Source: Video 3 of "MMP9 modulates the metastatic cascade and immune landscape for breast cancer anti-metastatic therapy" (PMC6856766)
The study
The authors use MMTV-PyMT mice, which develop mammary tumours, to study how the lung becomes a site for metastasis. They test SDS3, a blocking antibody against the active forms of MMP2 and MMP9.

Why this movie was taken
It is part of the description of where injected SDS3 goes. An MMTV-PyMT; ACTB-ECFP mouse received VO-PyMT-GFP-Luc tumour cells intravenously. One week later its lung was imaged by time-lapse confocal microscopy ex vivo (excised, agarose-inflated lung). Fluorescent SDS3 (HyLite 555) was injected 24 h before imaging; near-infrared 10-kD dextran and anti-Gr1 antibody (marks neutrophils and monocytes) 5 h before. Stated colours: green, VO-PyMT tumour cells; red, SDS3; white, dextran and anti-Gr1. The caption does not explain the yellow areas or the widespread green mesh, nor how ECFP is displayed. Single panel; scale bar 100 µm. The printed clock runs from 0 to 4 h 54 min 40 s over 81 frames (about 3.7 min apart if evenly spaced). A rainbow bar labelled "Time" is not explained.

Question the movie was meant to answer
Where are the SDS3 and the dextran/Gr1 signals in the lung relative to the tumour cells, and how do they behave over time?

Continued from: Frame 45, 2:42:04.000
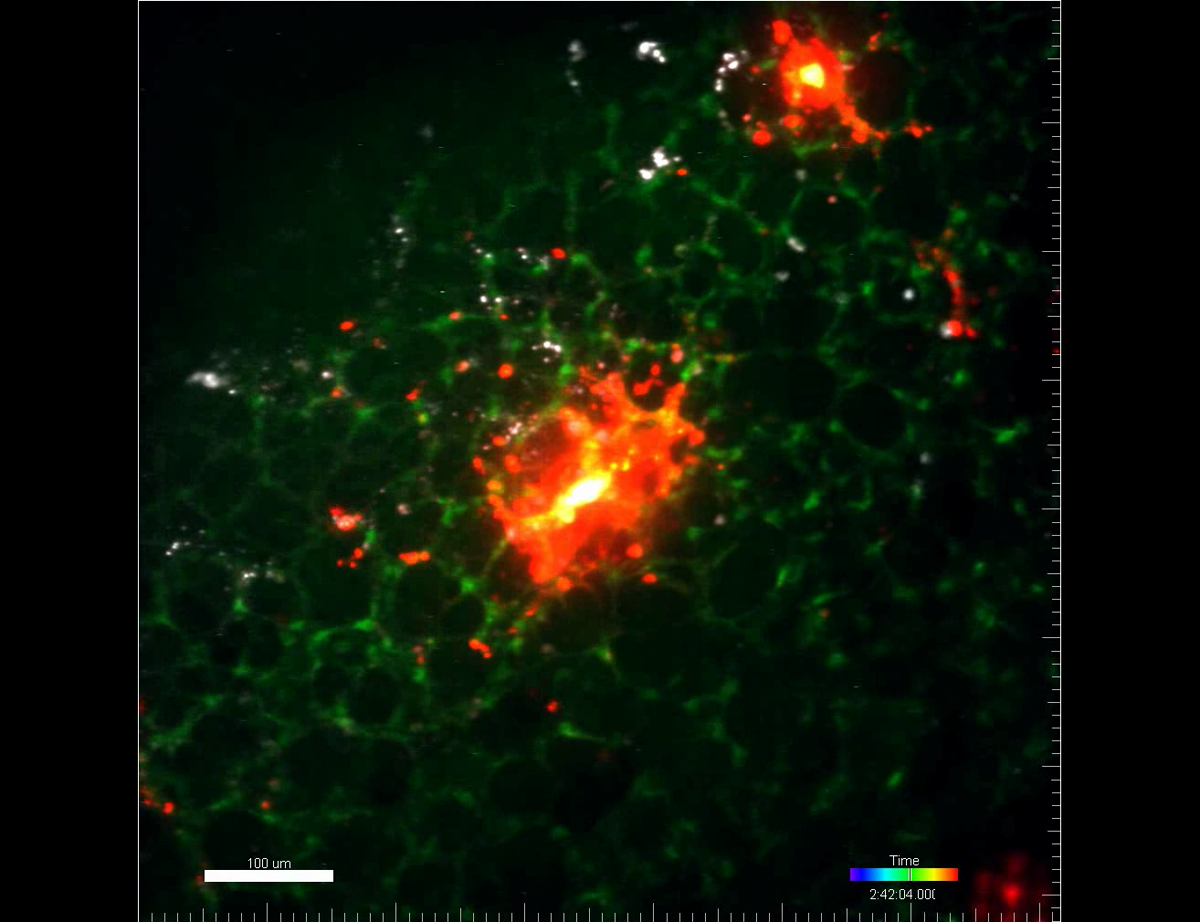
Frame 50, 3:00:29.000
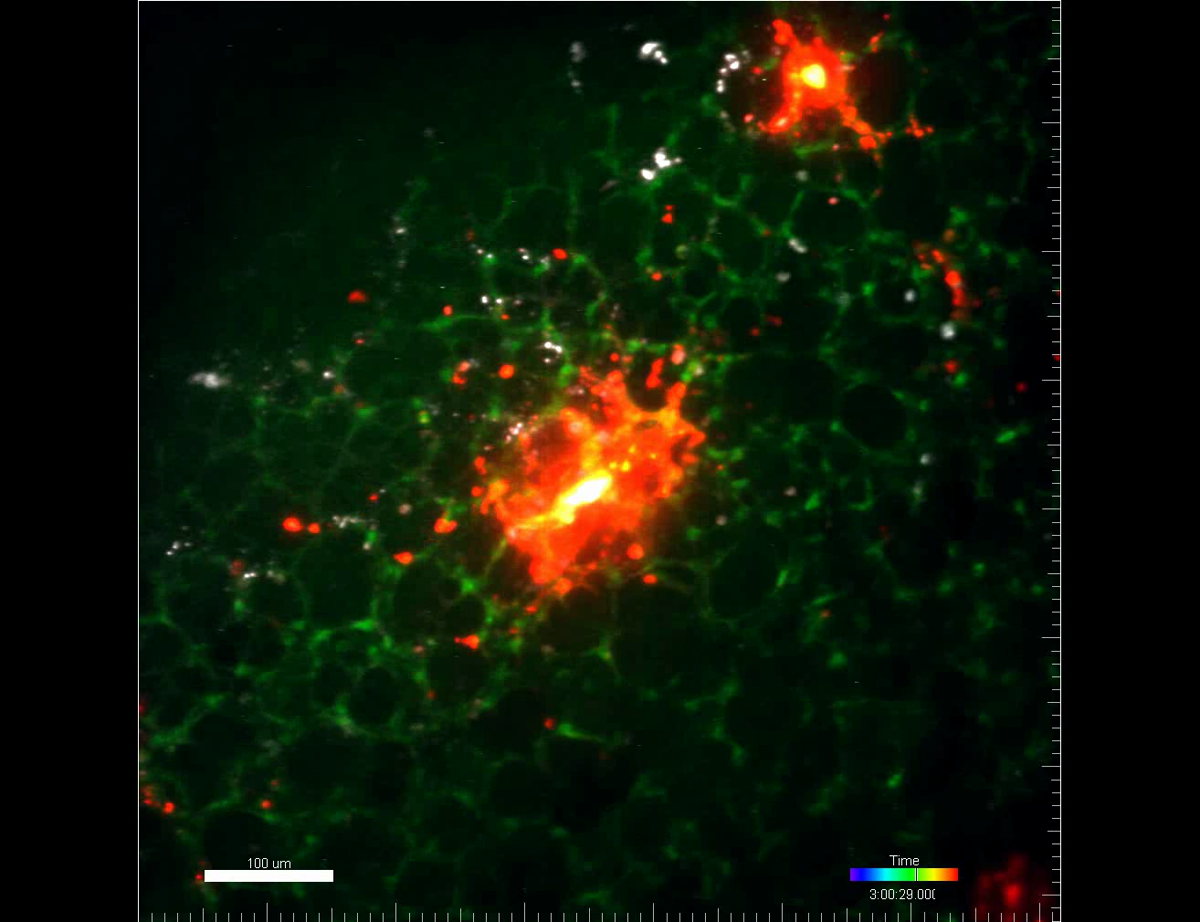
SDS3-carrying cells leave the dextran/Gr1 cluster rather than settling there, so the two labels at that site were mostly in separate, touching or stacked cells. Two rounded bodies peel away from it while the cluster holds position. If identity is kept, the leader covers about 75 µm in 11 minutes (roughly 7 µm/min) and then may be the faint body beside another dextran/Gr1 cluster. The second goes about 30 µm and stalls. This pace is faster than before and suits a crawling neutrophil or monocyte better than a sedentary macrophage, yet neither cell shows obvious dextran/Gr1 signal once clear, so its type stays open.

Not all traffic is outward: one follower moves about 25-30 µm back toward the larger focus, weakening the idea of a shared attractant at the cluster.

The distant chain's terminal lobe similarly separates, ending about 30 µm from its dextran/Gr1 companion, which stays put. At the smaller focus, the marginal body stretches into an arm continuous with the SDS3 mass. A compact dextran/Gr1 spot inside this body shifts with it, by 10-15 µm per frame over the last 7 minutes, so here one mobile cell probably carries both labels. It could be a phagocyte holding dextran or a Gr1-positive cell. Both cores remain anchored.

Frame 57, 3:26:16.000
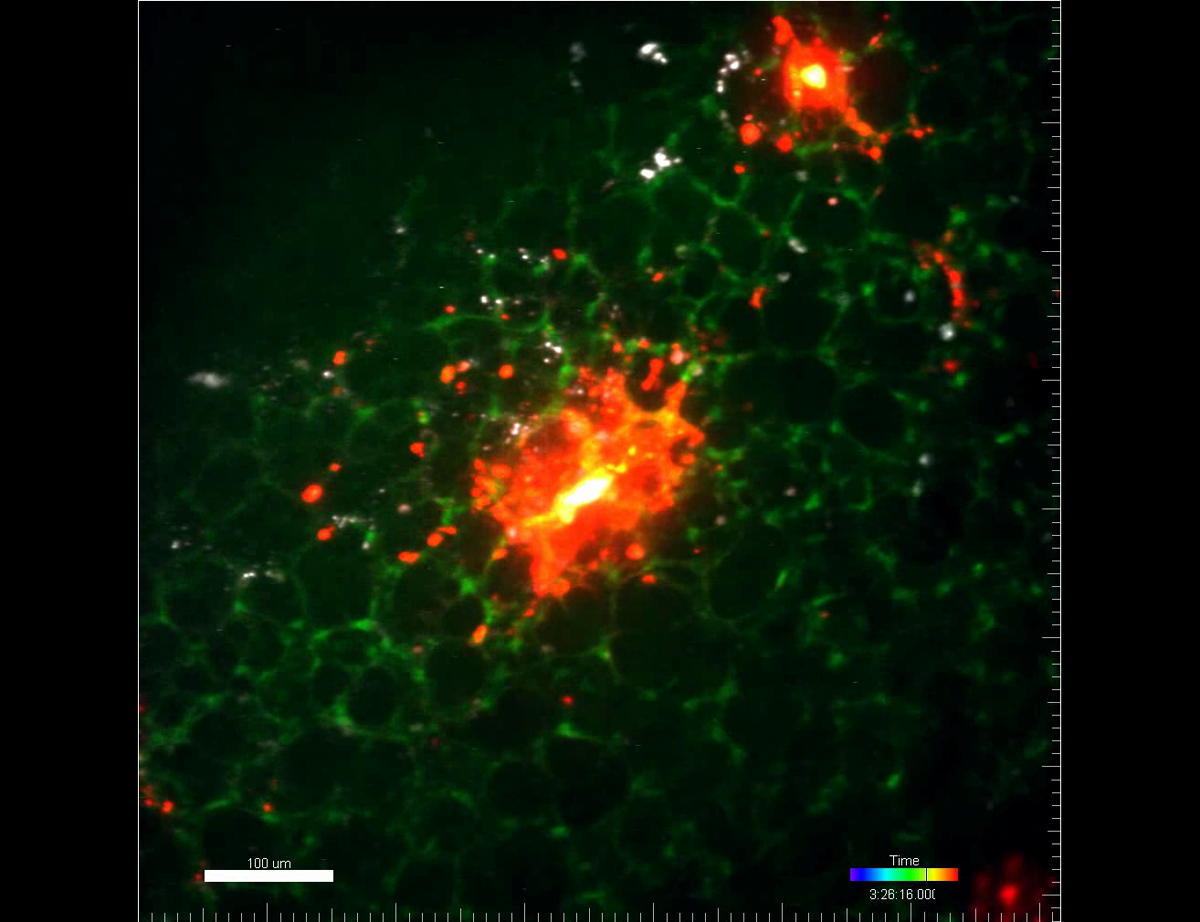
The SDS3-carrying cells that had migrated out from the larger tumour focus reverse course, while others pack more densely along its flank. If identities hold, the faint leader brightens, then returns about 80 µm through the septa in roughly 15 minutes (5-6 µm/min). Its companion goes back onto the dextran/Gr1 cluster, overlaps it for at least 4 minutes, then leaves again with no obvious dextran/Gr1 signal. Both slow almost to a halt some 30-40 µm apart while the cluster stays put, so contact there seems brief. These reversals argue further against a single sustained attractant at the cluster, though cells could have swapped identity between frames.

On the flank margin, several rounded SDS3 bodies now sit side by side, and the SDS3-covered area there grows by about 30%. The septal pattern beneath them changes little, so this looks more like local gathering than a change of depth, although cells rising from below the plane remain possible.

At the smaller focus, the marginal arm rounds up and resolves into two separate bodies, so it was probably elongated phagocytes rather than a fixed extension of the mass. The dextran/Gr1 spot stays with one of these bodies early on, then dims. The distant chain keeps to its alveolar wall, and both tumour-associated cores stay anchored.

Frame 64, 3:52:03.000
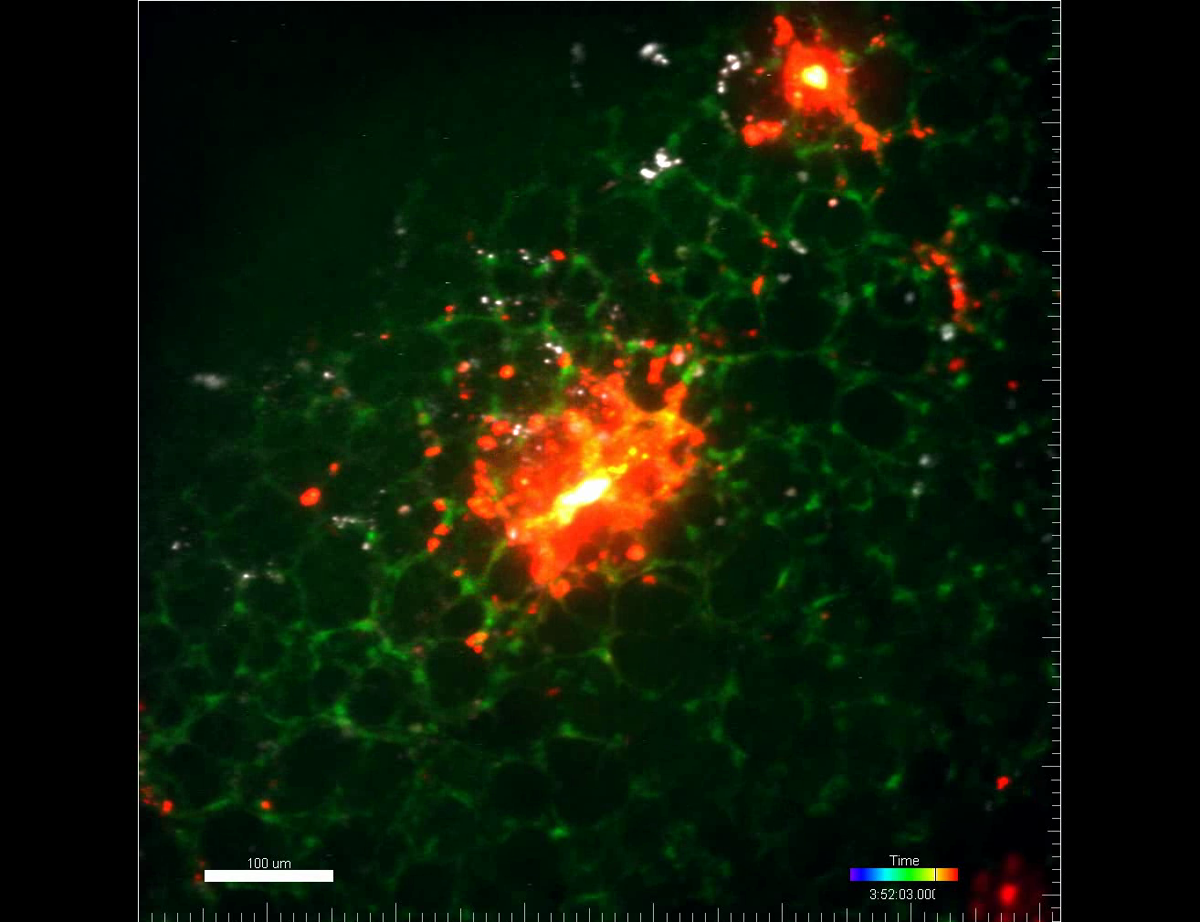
SDS3-carrying cells beside the larger tumour focus keep patrolling, and more of them now sit close against it. One resumes moving, crosses the edge of the dextran/Gr1 cluster, where it briefly overlaps the GFP-channel septum, and appears further along the alveolar wall. If it is one cell, it covers about 75 µm in 15 minutes, pauses, then vanishes within 4 minutes, probably by changing depth. Followers on that flank stretch, bead and regroup some 20-30 µm nearer the focus, while a larger rounded neighbour barely moves, so motility varies among SDS3-carrying cells.

Several rounded SDS3 bodies gather late at the focus's margin, next to dextran/Gr1 puncta that hold position. This could be local return or cells rising into view, so it does not establish recruitment.

At the smaller focus, the two separated marginal bodies regroup into a lobed arm, supporting reversible contact between phagocytes. The distant chain and both tumour-associated cores stay anchored.

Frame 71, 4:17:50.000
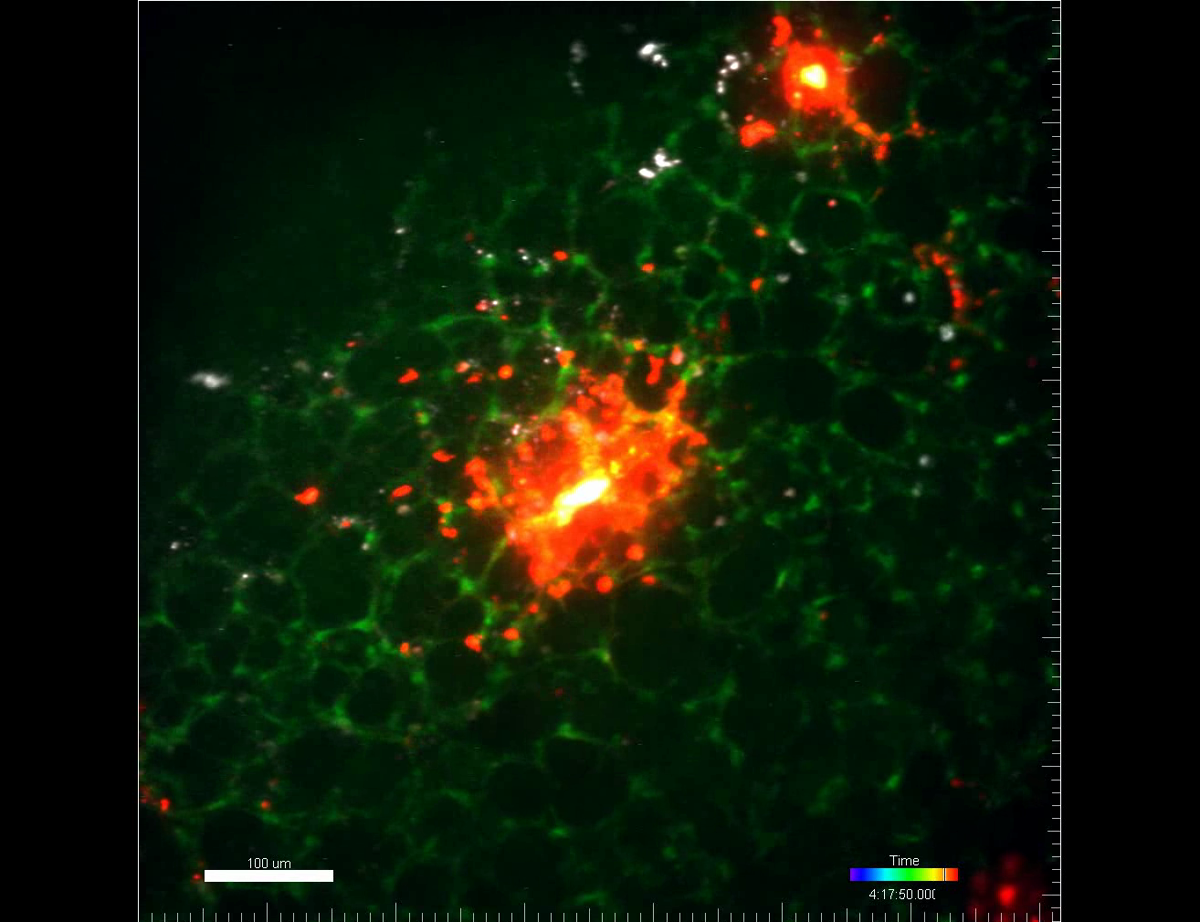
SDS3-carrying cells move out again from the larger tumour focus, while the row of bodies packed along its flank stays. If identity holds, one leaves that flank, covers roughly 100 µm along a curved path in about 18 minutes (near 6 µm/min), then halts by an alveolar wall. Others stretch and shift outward on the same flank. Late on, one body appears about 30 µm further out within a single frame interval, either a fast crawl or a cell entering the imaged depth.

The small companion of the large, nearly stationary body leaves it and ends on the dextran/Gr1 cluster, a second apparent contact there. The rounded bodies that had gathered at the margin beside dextran/Gr1 puncta are mostly gone or regrouped, so that gathering was transient. The SDS3-covered area on the neighbouring flank, in contrast, hardly changes, so some cells are held close to the focus while others come and go. Far from either focus, another SDS3 body drifts tens of micrometres and fades, so motility is not unique to tumour-adjacent cells.

The smaller focus's arm extends slightly; the distant chain and both cores stay anchored. Most dextran/Gr1 bodies hold position, some brightening or fading in place.

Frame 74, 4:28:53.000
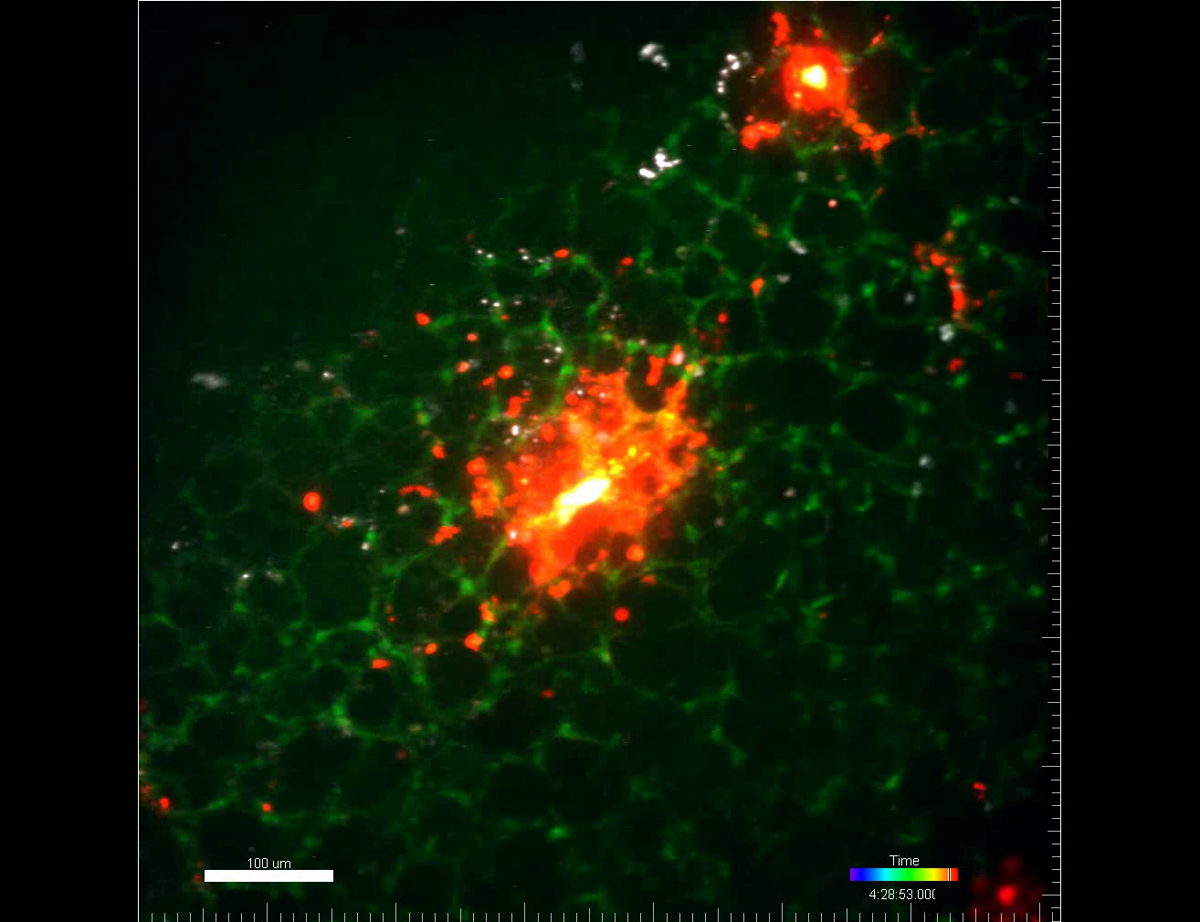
SDS3-carrying cells keep patrolling in short bursts, and no direction dominates. On the outer flank of the larger tumour focus, one cell barely moves at first, then stretches out and covers about 30 µm in a single 4-minute step (near 8 µm/min if it is the same cell). It rounds up again as it slows. This stretch-and-round cycle suits leukocyte crawling. Another leaves the tumour margin and stops, rounded, about 27 µm out, over what looks like an alveolar space. It may be in that airspace, as an alveolar macrophage would be, but could be on a wall above or below.

In the septa beyond the focus, an SDS3 body that overlapped dextran/Gr1 puncta appears to separate from them while the puncta stay put, again suggesting separate cells at that site. A further body appears beside dextran/Gr1 puncta at the focus's edge within one frame interval, so it may have changed depth.

The smaller focus's arms rearrange. Both cores, and the large body that has barely moved for over half an hour, stay in place.

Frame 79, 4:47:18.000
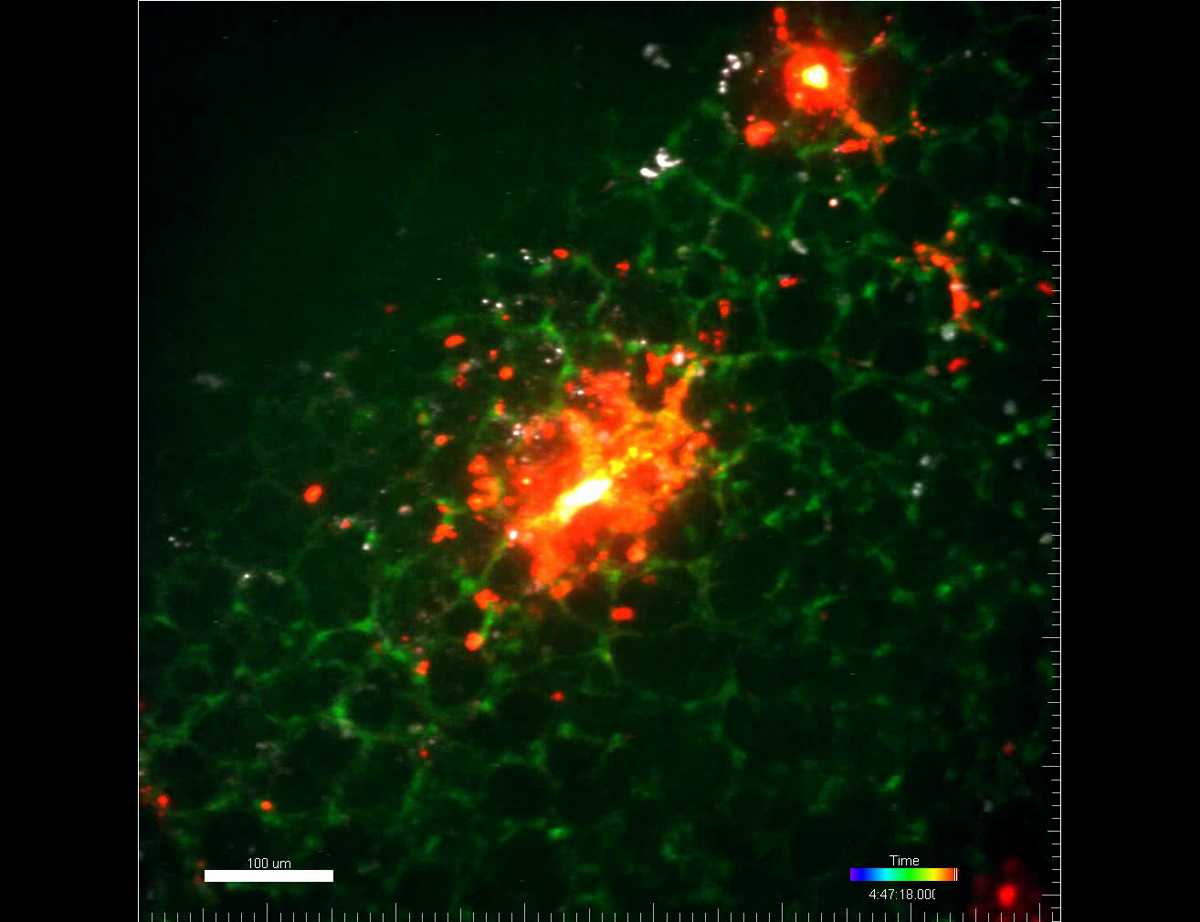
SDS3-carrying cells keep patrolling with no settled direction, alternating bursts with pauses. If identity holds, one leaves the larger tumour focus, overlaps a nearly stationary SDS3 neighbour for several minutes, then moves on, ending about 65 µm from its start. Its last step is its fastest (near 7 µm/min). The neighbour stays behind, so this looks like brief contact or passing at another depth rather than lasting association. On another flank, a body shifts about 30 µm outward in 7 minutes.

In the last 4 minutes the tissue shifts by about 1 µm and its septa change slightly everywhere at once, a smaller version of the earlier depth change. Several SDS3 bodies appear together on the far margin of the larger focus in that step and are more likely newly in view than newly arrived. The traveller's fast step, at over 25 µm, is far larger than the tissue shift.

Far from both foci, another SDS3 cell moves about 35-40 µm, confirming that tumour contact is not required for motility. The cell over the apparent alveolar space only elongates in place, which would suit an alveolar macrophage but does not prove that identity.

At the smaller focus, one lobed arm rounds into a compact body while another extends and beads, probably phagocytes reshaping. Most dextran/Gr1 bodies, the distant chain and both cores stay anchored; some outlying puncta fade where they sit.

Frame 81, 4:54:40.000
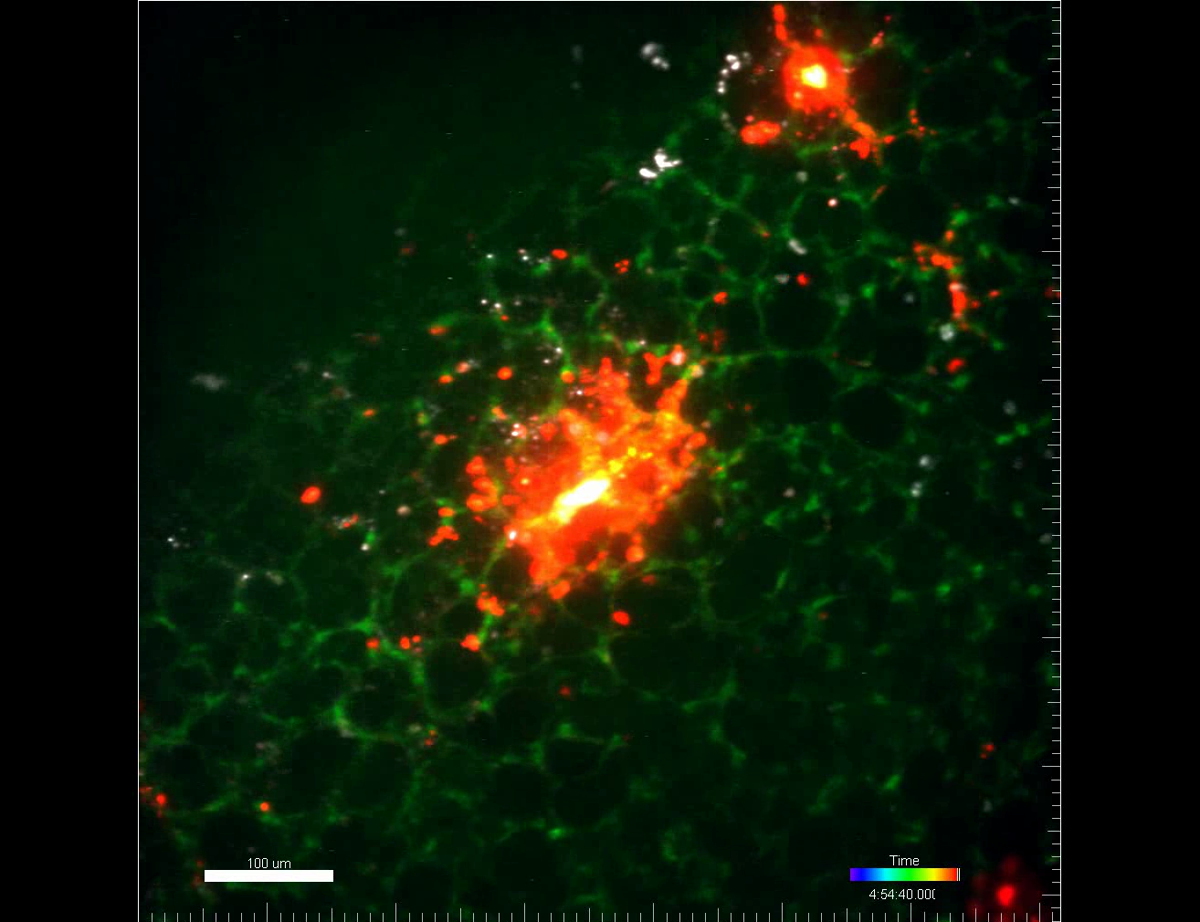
SDS3-carrying cells keep crawling and reshaping to the end of the movie. The recent traveller outside the larger tumour focus slows, adding only 15-20 µm in 7 minutes. On another flank, a different cell that had been pausing shifts about 18 µm in 4 minutes. In the next frame three bodies lie along that septum, the farthest another 26 µm on; it could be the same cell beside new arrivals, or the cell could have stretched or fragmented. Some bodies that had just come into view on the focus's far margin fade again, so part of this turnover is still a depth effect. Far from both foci, another SDS3 body moves about 15 µm, mostly in the last step. The cell over the apparent alveolar space rounds up in place.

At the smaller focus, the compact body elongates into lobes while the strand-like arm contracts, again suggesting reversible reshaping.

Overall, SDS3 concentrates around both anchored tumour-associated cores, partly in motile, probably phagocytic cells, and more of it lies along one flank of the larger focus and in the neighbouring septa than at the start. Most dextran/Gr1 bodies remain stationary and separate from the moving cells, but both cores carry dextran/Gr1-channel signal that has grown during the movie. The movie cannot show whether SDS3 there is bound to MMP2/9 or simply swallowed.

